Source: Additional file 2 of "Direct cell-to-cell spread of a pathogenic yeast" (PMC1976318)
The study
The authors let cultured macrophages take up the pathogenic yeast Cryptococcus neoformans, then use time-lapse microscopy for up to 16 h to follow the infected cells and the fate of the yeast inside them.

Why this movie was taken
It is an example from the mouse macrophage-like cell line J774 with strain 125.91 (serotype A, a Tanzanian clinical isolate). According to the methods, J774 cells were pre-treated with PMA, given yeast coated with the antibody 18B7 at ten per macrophage for 2 h, and washed to remove yeast not taken up. Greyscale images, with no fluorescent marker described; 32× dry objective, 37°C. Single panel, cropped and sharpened; one frame every 90 s, with a clock in minutes (0.0 to 202.5). No scale bar. In the first frame only, a semi-opaque mask leaves the cells of interest bright, at upper right and bottom left; the upper-right macrophage holds two internalised yeast, and a white arrow marks the yeast to follow. Some yeast are attached to cell surfaces rather than inside.

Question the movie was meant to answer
What happens over time to the marked yeast and to the highlighted macrophages?

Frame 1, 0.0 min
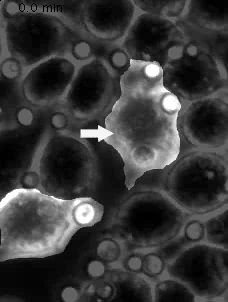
The system is a meeting of predator and prey: J774 macrophages and the encapsulated yeast *Cryptococcus neoformans*. The yeast's polysaccharide capsule normally hinders uptake, but antibody 18B7 binds the capsule and lets macrophage Fc receptors grip it, while PMA primes the cells through protein kinase C. Actin-driven membrane then wraps the yeast into a phagosome, which normally acidifies and fuses with lysosomes. From other work, *C. neoformans* tolerates this compartment and can survive or bud inside it. The yeast may therefore be contained or killed, multiply, or leave its host, and only following single cells over time can tell these apart.

At the start, uptake has already happened. The upper macrophage is spread, with an irregular, tapering outline that suggests an adherent, motile cell. It is stated to hold two yeast. A dim, rimmed body at its lower end is the clearest candidate for one, though it could be a vacuole; the arrow points to the cell's left flank, where no second body is distinct yet. Two refractile round bodies at its upper margin may only be attached. The lower macrophage carries a yeast in a protrusion away from its main body, ringed by a dark zone that is probably capsule, phagosome space or both, and a faint round inclusion lies beside its dense body. Other yeast lie on or between neighbouring cells, so overlap alone does not prove internalisation. No yeast is visibly leaving its host yet.

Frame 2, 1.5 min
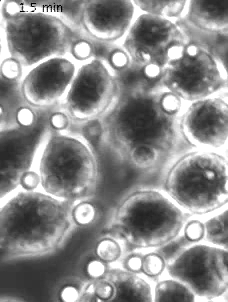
Neither the highlighted macrophages nor their yeast visibly changed in these 90 s. The overall brightening is only the opening mask being removed. The yeast keep their positions, so they are probably held by membrane or antibody-coated capsule rather than drifting freely, and no expulsion or budding has begun.

The unmasked view does revise the first note: the upper macrophage's sharp, tapering outline was partly the mask's edge. Its thin margins fade into the background, while many neighbours are rounder with bright phase halos, so this cell is probably flatter and well spread on the substrate. The darker, rimmed body at its lower end persists as a discrete compartment, either a yeast in a phagosome or a vacuole. The bright yeast near its upper margin sits close to a neighbouring cell, and the lower macrophage's yeast lies right at its edge with little clear cytoplasm around it, so either could be surface-attached.

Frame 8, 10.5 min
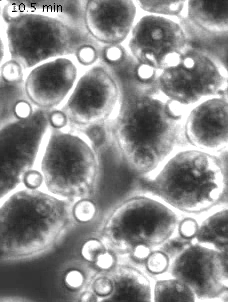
The upper macrophage is drawing in its margins and changing shape while still carrying its cargo. Its diffuse, flattened edges narrowed and sharpened mainly between 3 and 6 min, and a bright phase halo now flanks it, as expected when a cell retracts and thickens. Actomyosin contraction with loss of some adhesions is the probable cause, though pressure from neighbours could contribute. The compartment at its lower end moves with the cell body, which supports its being internal, but its lower contrast leaves yeast or vacuole unresolved. The bright yeast at its upper margin also stays alongside as that margin shifts, so it is attached or enclosed.

The macrophage to its lower right has extended a pointed process toward that lower end, showing that these cells remain motile. Several yeast between cells shift slightly, probably tugged by moving membranes. The lower macrophage's yeast stays at its edge; no expulsion or budding is visible.

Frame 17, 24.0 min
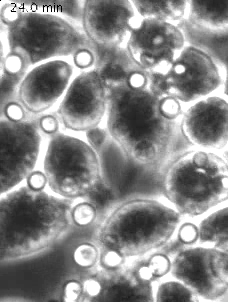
The upper macrophage is re-spreading and broadening without releasing its cargo. Its body widens by 24 min, while the compartment at its lower end stays put and becomes a clearer, rimmed sphere at about 18 to 21 min. That persistence through another shape change favours an internalised yeast, although a vacuole is not excluded.

Yeast near its upper margin behave differently. One shifts between 10.5 and 12 min from the neighbour's edge to this macrophage's upper border, then holds there. Another, farther up between cells, travels nearly three yeast diameters to a new junction by 19.5 min. These are probably surface-bound yeast pulled by moving membrane, so being carried along with a cell is weaker evidence of enclosure than I implied.

The lower-right neighbour retracts its pointed process and rounds up, probably by actomyosin contraction, so that contact did not lead to visible transfer. The lower macrophage's yeast remains at its edge. No expulsion or budding is visible.

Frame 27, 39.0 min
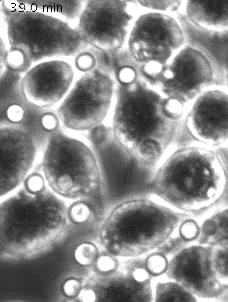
The upper macrophage keeps its cargo while its contacts with neighbours are rearranged. By 39 min a bright cleft separates it from the neighbour above and to its right, and a dark flap beyond its upper-left border withdraws by about 28.5 min; both probably reflect membrane retraction. The compartment at its lower end stays put as a rimmed sphere with textured contents, roughly as wide as a nearby yeast with its surrounding ring. This strengthens the case for a yeast in a phagosome, with cytoplasm perhaps reducing the refractive contrast that makes outside yeast bright, though a vacuole with debris remains possible.

The yeast at its upper border shifts slightly away from that neighbour, while the one on its right flank stays at the cell-cell junction. The lower-right macrophage, rounded earlier, again extends a point toward the compartment's end from about 34.5 min, but no transfer is visible.

In the large lower-left macrophage, a faint round body becomes distinct again from about 33 min, on the side facing its edge yeast. A similar body lay there until about 20 min, so this cell has probably carried its own inclusion from the start, either a vacuole or a yeast moving in depth. The yeast at its edge has not left, and no expulsion is visible.

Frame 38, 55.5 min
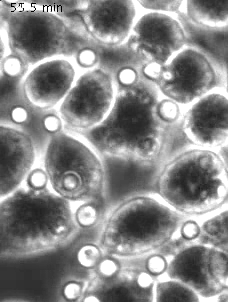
The upper macrophage is changing direction while still holding its cargo. Its body compacts to about 49.5 min, with a scalloped margin of bright vesicles or folds that may be ruffling and macropinocytosis, which PMA promotes. By 52.5 to 55.5 min it sends a broad lobe down and to the left, probably actin-driven, reaching the small dark body that had lain between cells. That body darkens from 51 min and ends as a dark patch at the lobe's tip, so it may be covered, engulfed or part of a retracted process of this cell. The rimmed compartment persists at its lower end, and by 55.5 min a second round outline appears to its left, on the flank marked by the arrow, a candidate for this cell's second yeast. The yeast at its upper border stays put while the dense cell body draws away, which favours attachment to thin membrane or a neighbour over enclosure.

In the teardrop-shaped macrophage below and to its left, a faint round body resolves by 52.5 min into a bright core inside a clear ring. This fits a yeast with its capsule or phagosome space, though focus may have sharpened it. The lower-right macrophage withdraws its point again. No expulsion is visible.

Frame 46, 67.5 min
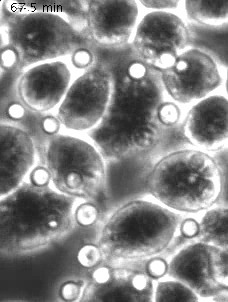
The upper macrophage spreads back toward the yeast at its upper border while keeping its internal cargo. Between about 61.5 and 67.5 min its dense cytoplasm extends upward until it lies against and partly around that yeast, probably by actin-driven protrusion. The yeast shifts only slightly and stays highly refractile, so this could be early engulfment of an antibody-coated target or simply the cell sliding beneath it.

At the cell's lower end, two rimmed spheres of similar size lie side by side at 57 to 60 min, so the outline glimpsed at 55.5 min is a second compartment. This pair could be the two internalised yeast stated for this cell, though vacuoles remain possible. Fine folds or striations then blur both, probably ruffling or a focus change, so their fading is not evidence of digestion or escape.

The teardrop-shaped macrophage becomes rounder and its yeast stays in place; the surrounding ring fades from about 60 min, which may only be focus. No expulsion or budding is visible.

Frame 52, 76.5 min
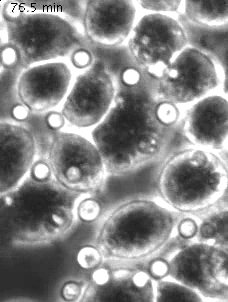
The upper macrophage pulls its dense body back from the yeast at its upper border and shifts toward its lower end, still carrying its cargo. By about 70.5 min a grey zone, probably thin lamella, separates yeast and cell body. The yeast follows by less than its own diameter and stays highly refractile, so engulfment did not visibly go to completion; a membrane tether would explain the partial following.

At the cell's lower end, the right-hand sphere reappears from 70.5 min and is sharply rimmed by 76.5 min, with bright granules inside or against it. Its earlier fading was therefore not loss. The granular contents could be a yeast with adjoining vesicles or a vacuole with debris. Its left-hand partner also returns from 70.5 min and becomes a darker sphere with a clear lower rim by 73.5 to 76.5 min, at the cell's leading lower tip. Both compartments thus move with the cell body.

The lower-right macrophage rounds up after a brief pointed extension, and a round body resolves beneath its upper margin. In the large lower-left macrophage, the small bright inclusion now appears to lie inside a rimmed compartment. Either could be a vacuole or a phagosome. No expulsion or budding is visible.

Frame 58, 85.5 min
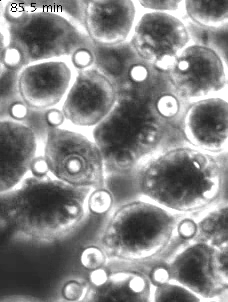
The upper macrophage keeps pulling its dense body away from the yeast at its upper border, leaving a wider zone of thin lamella, while its internal cargo stays put. That refractile yeast moves slightly away from the cell body, which further weakens the engulfment reading. At the cell's lower end the granular right-hand sphere persists, and its left-hand partner is rimmed again by 85.5 min. The return of both supports two stable compartments, probably phagosomes, although vacuoles remain possible.

The lower-right macrophage stops being round and, from about 81 min, extends a broad lobe toward that lower end, probably by actin-driven protrusion. A bright sliver appears beside its rimmed inclusion, perhaps refractile vacuole contents or a yeast edge.

The teardrop-shaped macrophage flattens, and by 85.5 min its yeast shows sharp concentric rings, so the earlier fading was not loss of its capsule or phagosome space. The large lower-left macrophage advances its edge, and the neighbouring yeast shifts outward by over half its diameter, as expected if pushed or tethered at the surface. No expulsion or budding is visible.

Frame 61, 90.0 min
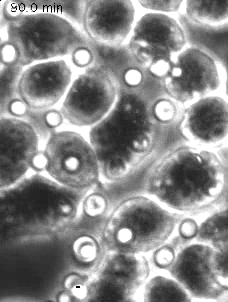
Yeast at the bottom of the group are being swept over neighbouring cells, a fast surface movement rather than uptake or escape. Between 85.5 and 88.5 min one very refractile yeast leaves the upper edge of the bottommost macrophage and comes to overlie the macrophage above, moving further over it by 90 min. A second slides onto another yeast until their outlines nest, which is stacking at different heights, not budding. A third moves the same way, and the bottommost cell advances behind them. They are probably loosely attached and carried by membrane, though free drift over the cells could contribute.

The upper macrophage compacts into a sharper body and extends its lower end. Both rimmed compartments shift with it and remain distinct, strengthening the case that they are internal. The lower-right macrophage withdraws its lobe and rounds again.

The large lower-left macrophage draws its edge back, and the adjoining yeast follows slightly, favouring tethering over pushing. The teardrop-shaped cell, now rounder, keeps its yeast. No expulsion is visible.

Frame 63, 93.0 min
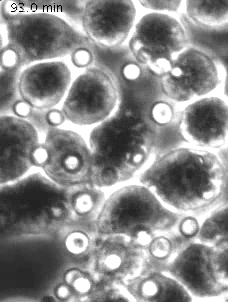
Loose yeast keep drifting over the lowest macrophages, and this looks more like free movement above the cells than uptake. The stacked pair separates, confirming stacking rather than budding. The yeast overlying the macrophage above first shifts further up, then is no longer there by 93 min, when very refractile yeast lie at its lower edge and over the bottommost cell. Which is which is uncertain across these jumps. Another appears over the neighbouring macrophage. Their differing paths do not match any one cell's motion, weakening my membrane-carriage reading. The bottommost macrophage meanwhile becomes paler with a folded margin, probably spreading and ruffling.

The upper macrophage shifts toward its lower end, leaving the yeast at its upper border farther behind. Both compartments travel with it. The right-hand one now shows a compact bright core inside a ring, like the teardrop cell's yeast, which favours a yeast in a phagosome, although focus may contribute. The left-hand one remains a dark, rimmed sphere. No expulsion from this cell is visible.

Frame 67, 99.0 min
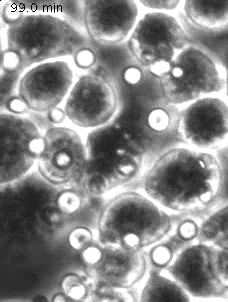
The large lower-left macrophage flattens and spreads while the upper macrophage moves toward it. Between 94.5 and 97.5 min its dark cytoplasm advances over its former bright lower margin, probably as an actin-driven lamella, and by 99 min its edge yeast has moved inward by most of its own diameter. The upper macrophage shifts further toward its lower end, carrying both compartments without emptying either. The right-hand one moves with the dense body and opens into a clearer ring, but its contents change from a round core to an irregular, elongated bright patch: a yeast with adjoining vesicles, or debris in a fluid-filled vacuole. New bright granules above it, one prominent by 96 min, may be vesicles or folds.

Loose yeast keep relocating. One leaves the pale bottom macrophage between 94.5 and 96 min and settles beside its neighbour, while another leaves the bottom-edge cell, again favouring surface drift. The tapered macrophage above rounds up, and a yeast now sits within its lower outline, either overlapped or being engulfed. The teardrop-shaped cell shifts with its ringed yeast, supporting enclosure. No expulsion is visible.

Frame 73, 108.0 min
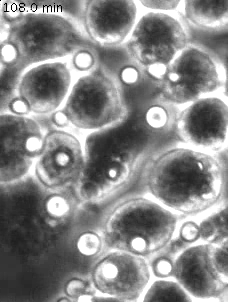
The pale macrophage at the bottom of the group has gained a yeast, the strongest candidate so far for fresh uptake. Between 99 and 102 min the yeast crosses from the cell's edge to well inside its outline, briefly ringed by a dark zone, and it is still there at 108 min as the cell rounds and its margin sharpens. Antibody-driven phagocytosis would fit, but the yeast stays very refractile and earlier loose yeast drifted over cells, so it could still lie on top. The yeast within the tapered macrophage above also shifts with its host, favouring attachment or enclosure over chance overlap.

The upper macrophage elongates further toward its lower end, led by its left-hand sphere, which sits right at the advancing tip. In the right-hand compartment, the irregular bright patch condenses by about 106.5 min into a small round core, smaller than the surrounding yeast. Its repeated shape changes suggest mobile contents or changing focus and leave yeast or vacuole open. Ahead of this tip the lower-left macrophage stays broadly spread, and its edge yeast moves inward by over half its diameter. The yeast at the upper cell's upper border is left behind, while a neighbour extends a point over its upper flank. No expulsion or budding is visible.

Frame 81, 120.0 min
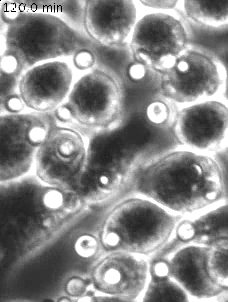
The two highlighted macrophages come into close contact, and one of the upper cell's compartments is carried to the meeting point. The upper macrophage pushes its lower end toward the large lower-left macrophage. By 118.5 to 120 min its left-hand sphere lies in a thin, paler zone directly beside that cell's edge yeast, ahead of the dense body. Cell-to-cell transfer is now a possibility, but a sphere simply riding in a protruding tip or overlapped by the neighbour would look the same. The right-hand compartment's bright core stays with the dense body, though its ring fades.

The lower-left macrophage, broadly spread until 117 min, abruptly pulls back its thin margin by 118.5 min, leaving a long, straight edge that is probably under actomyosin tension. This happens just as the sphere arrives, which may be coincidence or a response to contact. Its yeast shifts slightly inward.

In the tapered macrophage, the yeast slides along the lower margin, mostly from 112.5 to 115.5 min, then stops within the outline, consistent with phagosome transport or surface movement. The teardrop cell's yeast moves upward inside clear rings. The pale cell keeps its yeast. No expulsion is visible.

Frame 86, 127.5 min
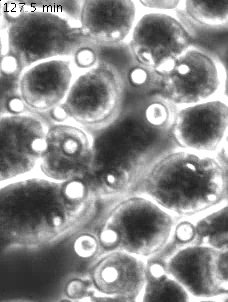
The lower-left macrophage contracts and shifts its body toward the upper macrophage, tightening their contact. Its long, straight margin draws in from 121.5 min and its dense body becomes rounded, probably as actomyosin tension releases rear adhesions. Its edge yeast advances by just over one yeast diameter toward the upper cell's tip, mostly between 121.5 and 126 min. By the end it sits in a dark ring where the two highlighted cells and the teardrop-shaped cell meet, so which cell holds it is unclear.

This yeast slides across the upper cell's left-hand sphere. At 121.5 to 123 min the sphere's pale rim still curves out from behind it, and from 124.5 min only an arc remains beneath it, along the lower-left cell's margin. The sphere is therefore probably hidden by the very refractile yeast, and its disappearance is poor evidence of collapse; if it is changing host now, the crossing is out of view. Its low contrast still leaves yeast or vacuole open. The right-hand compartment stays with the upper cell and regains a clear rim around its core, so its faded ring was not lysis.

The lower-right macrophage rounds up, leaving a wider grey gap. The teardrop cell keeps its ringed yeast.

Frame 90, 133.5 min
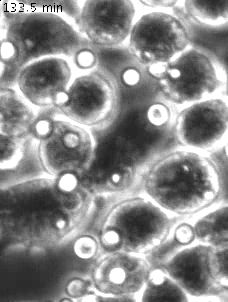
The lower-left macrophage now shows a dark, rimmed sphere just inside its margin, uncovered as the edge yeast moves off by over half its diameter. A dark bulge is visible beneath the yeast from about 129 min, and the whole rim by 133.5 min. The sphere is about as wide as the upper cell's left-hand compartment and lies within roughly a quarter of its own width of where that compartment was last clear at 120 min. Probably one body stayed almost still while the yeast passed across it and the lower-left cell's cytoplasm came to surround it, as transfer between the cells would require. The membrane crossing itself was not seen, and overlap or a vacuole already in this cell remains possible. The upper cell keeps its right-hand compartment, whose compact core lies to one side of a wider ring, so that cargo was not handed over.

The macrophage left of the teardrop-shaped cell pulls away, abruptly between 130.5 and 132 min, and resolves into two dark bodies, either overlapping cells separating or one cell deeply constricting. The yeast from their junction stays with the teardrop cell and moves up its border, so it is probably surface-held. The teardrop's own yeast dims and its ring fades, as in earlier focus shifts. The pale macrophage's yeast moves centrally, consistent with uptake. No expulsion is visible.

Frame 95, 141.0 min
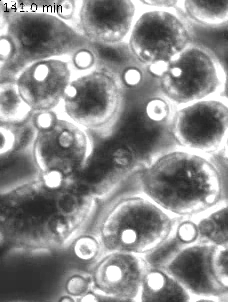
The upper macrophage draws its remaining compartment deeper into its body, away from the contact with the lower-left macrophage, so this cargo is being retained. Between 136.5 and 141 min it moves up by about its own width, while the cell's lower flank becomes a straight, folded margin, probably through contraction and cytoplasmic flow. Its bright core, still present at 139.5 min, gives way to granular contents at 141 min. The lower-left macrophage's bright inclusion turns granular at nearly the same time, so a focus change is likelier than digestion.

The possibly transferred sphere stays in the lower-left macrophage while the edge yeast slides by most of its diameter to the teardrop cell's tip, so the two are separate bodies. The sphere's rim is now complete and smooth, well inside the cell's margin.

A yeast appears at the lower edge of a macrophage above the teardrop cell at 135 min, crosses its outline and stops near the opposite edge by 138 min. Such speed favours surface drift over uptake. The tapered macrophage's yeast moves inward at 139.5 to 141 min, so enclosure is possible. No expulsion is visible.

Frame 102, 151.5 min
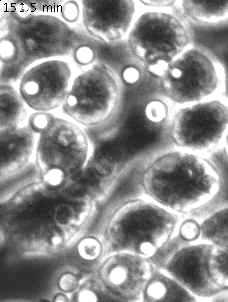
The upper macrophage reverses its cargo transport. Its remaining compartment drifts steadily back toward the lower-left macrophage by about its own width, so the inward movement at 141 min was not lasting retention. Cytoplasmic flow or motor-driven transport could do this, and no handover is visible. In the lower-left macrophage the possibly transferred sphere shifts inward and its rim sharpens while its interior stays dark, so it resembles a vacuole as much as a yeast phagosome. The bright inclusion nearby becomes compact again, so its granular look was not digestion.

The tapered macrophage's yeast jumps outward by 142.5 min and then stays at the lower edge, weakening my enclosure reading. The yeast over the macrophage above the teardrop cell crosses about one diameter, mainly between 144 and 147 min, as that cell compacts, but stays within its outline. It may now be internal, though surface attachment remains possible.

The teardrop cell's own yeast keeps dimming and looks lobed by 151.5 min, while the yeast at that cell's tip stays very bright, so the loss is local rather than a change of the whole field. It may be moving in depth inside its host or losing refractility. No expulsion is visible.

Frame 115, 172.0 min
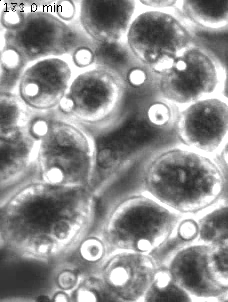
The two highlighted macrophages draw apart, and each keeps one rimmed compartment. The dark cytoplasm bridging them persists to about 162 min. By 165 to 168 min the lower-left cell has rounded up with a distinct border, probably by contraction and loss of contact. The possibly transferred sphere moves deeper with this cell, so it belongs there and is not an overlapping tip of the upper macrophage. Transfer stays possible but unproven, because a vacuole already in this cell would also stay behind. The upper macrophage retracts upward with its remaining, now faint, compartment, so that cargo is neither handed over nor expelled.

The former edge yeast ends up within the teardrop cell's lower outline, either taken up or lying on it. In the macrophage up and right of the teardrop cell, the cell body shrinks from a small bright body, leaving it in the cleft at about 168 to 171 min. Expulsion would look like this, but so would a surface-bound yeast left by a retracting margin. The right-hand neighbour's brief protrusion toward a free yeast, at 154.5 to 157.5 min, withdraws without capture.

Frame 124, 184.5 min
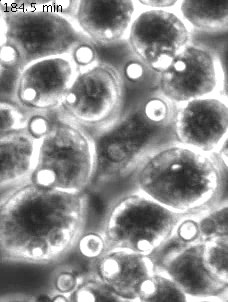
The upper macrophage continues to withdraw from the lower-left one with its remaining compartment inside. The compartment moves up with the shortening lower end by nearly its own width, and its rim and textured contents become clearer by 180 to 184.5 min, perhaps through focus. This argues against lysis, expulsion or late handover, but still does not tell yeast from vacuole. The lower-left macrophage keeps both inclusions as the possibly transferred sphere drifts back toward its margin.

The small bright body I considered possibly expelled was not released: it alternates between the cleft and the neighbouring macrophage's outline, then sits inside that outline at 183 to 184.5 min. It was probably tethered or held at the moving margin, so recapture is possible but unproven.

The former edge yeast slides to the teardrop cell's lower-left border, weakening the uptake reading. The lower-right macrophage extends a lobe toward the upper cell at 175.5 to 177 min and withdraws it by 180 min, another actin-driven probe without visible transfer.

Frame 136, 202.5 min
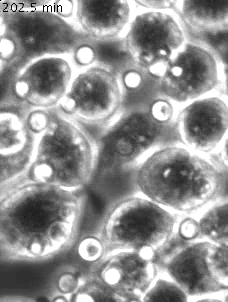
The two highlighted macrophages finish the recording apart and intact, each holding a rimmed compartment. The upper cell draws in its lower end, probably by contraction, and carries its compartment slightly farther from the old contact; bright granules, perhaps vesicles, remain beside it. The lower-left cell keeps its rimmed sphere and the small bright inclusion it carried before contact.

The final count favours transfer more than I allowed. The upper cell's two compartments became one during close contact, and a similar sphere appeared in its partner and stayed for 69 min, about 35 of them after the cells separated. Neither host burst, so handover would be non-lytic. Still, no crossing was resolved, and a vacuole or overlap at the contact remains possible.

The teardrop cell's own yeast, already dim, can no longer be picked out with confidence, while surface yeast around it stay bright; it may lie out of focus or be losing refractility. The yeast over the macrophage above slides to its outer border by 196.5 to 202.5 min, weakening my internalisation reading, whereas the pale cell's yeast stays inside its outline. No budding is visible, so this record shows persistence and relocation, not proliferation.

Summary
J774 macrophages take up antibody-coated *Cryptococcus* through Fc receptors, then move and reshape while carrying it in phagosomes. Actin protrusion and actomyosin contraction probably drive these changes. From 10 to 108 min the upper macrophage retracted, re-spread and moved toward the lower-left cell. Two low-contrast compartments, resolved side by side from 57 min, travelled with it, the left-hand one ending at its leading tip. The lower-left cell meanwhile spread widely (97.5–117 min), then abruptly pulled in its margin at 118.5 min, just as the left-hand compartment reached its edge yeast. That bright yeast slid across the compartment and hid it after 123 min. As the yeast moved off, a rimmed sphere of the same width lay almost at the same spot, now inside the lower-left cell (133.5 min). The right-hand compartment moved inward to 141 min, back by 151.5 min, and stayed in the upper cell. The two macrophages drew apart by 165–168 min, and at 202.5 min each was intact with one such compartment. This fits non-lytic transfer of a yeast between hosts. Meanwhile many bright yeast slid over or between cells, and one probably entered the pale bottom macrophage. No budding was visible.

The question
The movie answers this partly. The arrow at 0.0 min points to the upper macrophage's left flank, where the left-hand compartment later resolves (55.5–57 min), so that is probably the marked yeast, although no distinct body is clear at the arrow tip. It most likely passed into the lower-left macrophage: it is in the donor at 93.0 min, at the contact at 118.5–123 min, in the recipient from 133.5 min, and stays there after separation to 202.5 min. The second compartment remains in the donor, and neither macrophage lyses. The crossing itself was hidden behind the edge yeast, so a pre-existing vacuole or overlap is not excluded. The bright edge yeast is a separate body. In other mouse macrophages, transfer of antibody-coated *C. neoformans* between touching cells was seen in about 2% of infected cells and was lost with an actin inhibitor [PMC1988836].

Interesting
1. Bodies inside cells change brightness while outside yeast stay highly refractile. The donor's right-hand compartment and the teardrop cell's yeast each went from a dim, textured disc to a bright core and back (the teardrop's was bright at about 80–132 min and dim by 150 min). So a dim, rimmed sphere can be a yeast, which strengthens the case that the transferred sphere was one. Movement in depth seems likeliest, but I am unsure; cell-wall and phagosomal-membrane labels with z-stacks would separate yeast from vacuole.

2. Only one compartment apparently changed host, while its neighbour approached the contact and withdrew (133.5–202.5 min). It was the one at the leading tip, so position may decide, or phagosome maturation or chance. Handover could be a direct passage or, as proposed in later work, expulsion followed at once by uptake in a touching cell [PMC9302974]; this movie cannot tell. Confidence is low from one event. Differently labelled donor and recipient membranes, with actin or microtubule inhibitors, would test the route and its machinery.

3. Antibody-coated yeast slide across several macrophages without evident capture, but one moved inside the pale cell's outline at 99–102 min and stayed. Binding may often stop short of engulfment, perhaps because receptors are occupied or the cells are already loaded. Sliding is clear; uptake is only probable. An outside-only yeast stain added during imaging would distinguish them.

